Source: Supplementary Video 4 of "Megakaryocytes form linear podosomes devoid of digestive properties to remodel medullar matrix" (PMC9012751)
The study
The authors culture megakaryocytes, the cells that make platelets, from mouse bone marrow progenitors. They study podosomes, F-actin-rich contacts between the cell and the surrounding matrix, on fibrillar collagen I. In these cells podosomes are seen as dots or as elongated 'linear podosomes' along collagen fibers.

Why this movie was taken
It is one of several live recordings made to follow individual podosomes over time. The cells are mature megakaryocytes (3 days with thrombopoietin, 'D3MKs') transduced with a lentivirus encoding Lifeact-GFP, which labels F-actin (green). They were cultured on Horm collagen (fibrillar collagen I, 100 µg/ml) for 5 h; no drug treatment is mentioned. The movie is a single-panel, single-channel confocal view of a small cropped region, with the collagen not shown. The bright elongated structures are called small linear podosomes in the caption. Frames are 20 s apart; 18 frames, so about 5.7 min. No clock or scale bar is visible in the frames supplied.

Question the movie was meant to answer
How do small linear podosomes on collagen change in shape, length, position and number over time, if at all?

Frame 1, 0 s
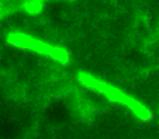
The megakaryocyte is gripping a collagen I matrix through podosomes, contacts in which a dense core of branched, Arp2/3-nucleated F-actin is, in other cells, ringed by integrins and adaptors such as vinculin and talin. Known podosome cores turn over their actin continuously, within tens of seconds to minutes, so a podosome that looks steady is still being rebuilt. In megakaryocytes, podosomes are thought to help the cell adhere to and remodel matrix, perhaps on the way to releasing platelets through the vessel wall. On fibrillar collagen some stretch along the fibres, and this recording asks whether such linear podosomes grow, shorten, move, split or fuse.

At the start, the cell holds two separate linear podosomes, rod-like and densely filled with Lifeact-labelled F-actin. They lie nearly end to end along one gently bending path, so they probably follow the same collagen fibre, though the collagen is not shown. The gap between them contains only weak actin signal, so no dense core bridges them yet. A rounder actin-rich structure at the edge of the region may be a dot podosome or the end of another linear one. Around them, faint strands and patches suggest a thin cortical actin network. The podosome signal is saturated, so their outlines are informative but internal actin density is not.

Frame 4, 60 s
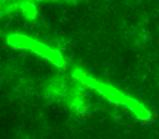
The two linear podosomes are remodelling mainly at their facing ends, while their far ends stay put. The inner tip of one podosome bends sideways. The neighbouring podosome's tip advances toward it, mostly in one step between 20 and 40 s, lengthening that podosome by about 7% and narrowing the gap, although only weak actin signal still separates them. Actin assembly at the advancing tip is the likely cause, but both inner ends shift roughly the same way, so the cell may also be pulling on a flexible collagen fibre beneath them. The lengthening podosome also raises a small bump on its flank at 20 s, which subsides by 40 s, and thins behind its tip by 60 s, so actin may be redistributing within it.

Beside the gap, the cell condenses diffuse cortical actin into two compact patches, most clearly in the last 20 s. The one nearer the lengthening podosome grows out of a haze already present at the start and at 60 s its centre reaches the saturated level of the podosomes, while the other stays weaker. These could be nascent podosome cores or transient actin clusters; persistence would help tell which. The rounder structure at the edge shifts and elongates, so it is mobile too.

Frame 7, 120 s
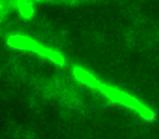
The megakaryocyte keeps both linear podosomes while remodelling actin along them, whereas the weaker actin patches beside the gap fail to persist. The patch nearer the lengthening podosome loosens first, and the other stays compact until 100 s before it too disperses, leaving a diffuse haze by 120 s. They were therefore more likely short-lived cortical actin clusters than podosomes that matured, although movement out of the confocal plane could also dim them.

The lengthening podosome now extends mainly at its far end, so growth is no longer confined to the facing ends. Its inner tip stops advancing and thickens by 100 s, with a narrow waist behind it that has partly filled by 120 s. The other podosome keeps its length but develops a waist at 120 s. Local imbalance between actin assembly and disassembly probably drives these shape changes, though fibre movement could contribute. The gap persists, so the podosomes have neither fused nor split.

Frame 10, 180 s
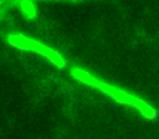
The cell now holds both linear podosomes nearly steady, and the constriction in the longer one proves persistent. Its waist stays at about the same place through 180 s, roughly a quarter to a third narrower than the thicker parts beside it. By 180 s the podosome looks more even mainly because those thicker parts slim down, not because the waist fills, and the waist's actin signal dips just below saturation there. A local balance between assembly and disassembly, or a feature of the underlying fibre, could keep this site thin; it has not split. The shorter podosome's dip was shallow and changes little, while its inner half curves into a gentle arc by 180 s, perhaps following a bending fibre.

The facing ends draw closer by 140 s, part slightly by 160 s and then stall, with only weak actin between them. The far ends barely shift, so both lengths are nearly steady and the earlier extension has slowed. The cortical haze beside the gap fades further without forming a new core, supporting the view that those patches were transient. The edge structure alternates between rounded and elongated, so it still cannot be classified.

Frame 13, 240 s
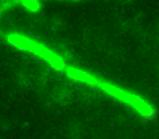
The longer podosome now reorganises along its length and comes close to dividing, while it also closes in on its neighbour. A small actin-rich bud stands out on its flank by 200 s. At 220 s a smaller bud sits nearer the gap, either the same one displaced or a second one, and by 240 s none remains. The long-lived waist fills by 220 s, but at 240 s a sharp constriction returns at nearly the same place, close to the last bud, leaving two thick segments joined by a bridge about 40% narrower. Local disassembly, or actin moving into the flanking segments, could cause this pinch. The site had just refilled, so it is not yet fission.

From 220 s, this podosome's inner tip resumes its advance and the gap shrinks to a sliver, still without a clear dense bridge. Its far end draws back slightly, so part of the approach is probably a shift of the whole podosome, by actin turnover or fibre movement, rather than growth alone. The shorter podosome thickens slightly along its inner half with little change in length.

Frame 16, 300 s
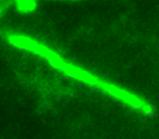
The megakaryocyte now joins its two linear podosomes into one continuous actin-rich structure. The facing ends first part slightly at 260 s, meet by 280 s with a notch still between them, and are bridged at nearly full width by 300 s. A slight step still marks the junction. New branched actin probably fills the gap as the ends come together, perhaps helped by fibre movement. Saturated signal cannot exclude closely apposed cores, so lasting fusion needs this bridge to persist.

The longer podosome's mid-length pinch meanwhile deepens to its narrowest at 280 s. At that moment its inner segment is joined more thickly to the neighbouring podosome than to its own outer segment, though weaker actin still crosses the pinch. By 300 s the pinch has only partly refilled, so division has stalled rather than clearly reversed. The far end draws in slightly and narrows into a neck from 280 s, leaving by 300 s a small round tip barely attached to the rod. Local actin loss probably outpaces assembly there, and the tip could detach as a dot podosome, dissolve or be reabsorbed. Joining and pinching thus occur together along one apparent track. Cortical actin beside the junction brightens modestly as a diffuse mesh, without forming a core.

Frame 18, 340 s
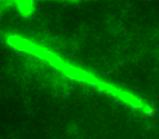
The megakaryocyte consolidates the joined podosomes into a single continuous linear podosome. The bridge stays at nearly full width for the 40 s after it formed, and the step at the junction smooths out by 320 s. This strengthens the case for fusion, although the saturated signal still cannot exclude tightly apposed cores. By 340 s the formerly shorter podosome has lost much of its bend, so the joined rod lies straighter; tension along the actin or a shift of the underlying fibre could explain this.

The far tip stays joined by a thin neck, narrowest at 320 s and little changed at 340 s, so detachment is not established. The mid-length waist persists but fills a little by 340 s, while the stretch just beyond it, toward the far tip, thins; actin is still being remodelled unevenly. Beside the rod, a cortical actin patch appears at 320 s and disperses by 340 s.

Over the whole recording, these podosomes change shape and apparently fuse. The longer one elongates modestly into the gap while the outer ends stay nearly in place, and its mid-length constriction fills and returns instead of completing a split.

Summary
The megakaryocyte holds collagen through linear podosomes, F-actin-rich contacts probably aligned along a single fibre here. In dendritic cells, half of a podosome core's actin is replaced in 20–40 s (PMC3609734), so assembly and disassembly can reshape a contact that stays in place. Two separate podosomes lie nearly end to end at 0 s. By 120 s the longer one has extended and narrowed the gap, while the shorter keeps its length. A waist forms in the longer podosome by 100 s and persists through 180 s. It fills by 220 s as buds come and go on the flank, then returns as a sharp pinch at 240 s, deepest at 280 s, without dividing. The facing ends part slightly at 260 s, touch by 280 s and are bridged at 300 s. The bridge persists to 340 s, making one straighter rod, while the far tip becomes a small, barely attached knob. Nearby cortical actin patches come and go without maturing. Local actin turnover probably drives these changes, perhaps aided by fibre movement, which linear podosomes can cause in these cells (Supplementary Video 8).

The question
The movie answers partly. Shape changes throughout: a mid-length waist forms, fills and returns (100–280 s), then only partly refills, and a terminal neck develops (280–340 s). The longer podosome lengthens by about 14% by 180 s and 18% by 240 s; the shorter barely changes. Position is largely stable: the overall span changes by under 4%, although the far end draws in slightly after 200 s while the facing ends approach. Number apparently falls from two to one by fusion (280–340 s); no lasting split is established. Saturated signal cannot exclude tightly apposed cores, and 40 s of persistence is short: in a companion recording (Supplementary Video 3), joined podosomes repeatedly separate and rejoin. With one pair, no visible collagen and no scale bar, the movie cannot give rates, frequencies or typical lifetimes.

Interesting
1. The outer ends stay nearly fixed while the gap closes. They may be firmly anchored, with assembly focused between them, or a shared fibre may guide growth. The pattern is clear, the cause uncertain. Imaging labelled collagen with Lifeact and vinculin, plus photobleaching at the facing ends, would separate assembly from fibre movement.

2. The longer podosome narrows at nearly the same place along the track for most of the recording (100–180 and 240–340 s), staying within about one podosome width. This could mark a boundary between core units or a fibre crossing. I am fairly sure of the fixed site, not of its cause. Unsaturated super-resolution imaging with labelled collagen could test it.

3. As the bridge forms, the mid-length pinch is deepest and the far tip begins to neck; the outer segment later thins just beyond the waist. Actin supply might be shared along the rod, but coincidence is quite possible, so confidence is low. Photoactivatable actin and many fusion events, with and without Arp2/3 inhibition, would test the link.

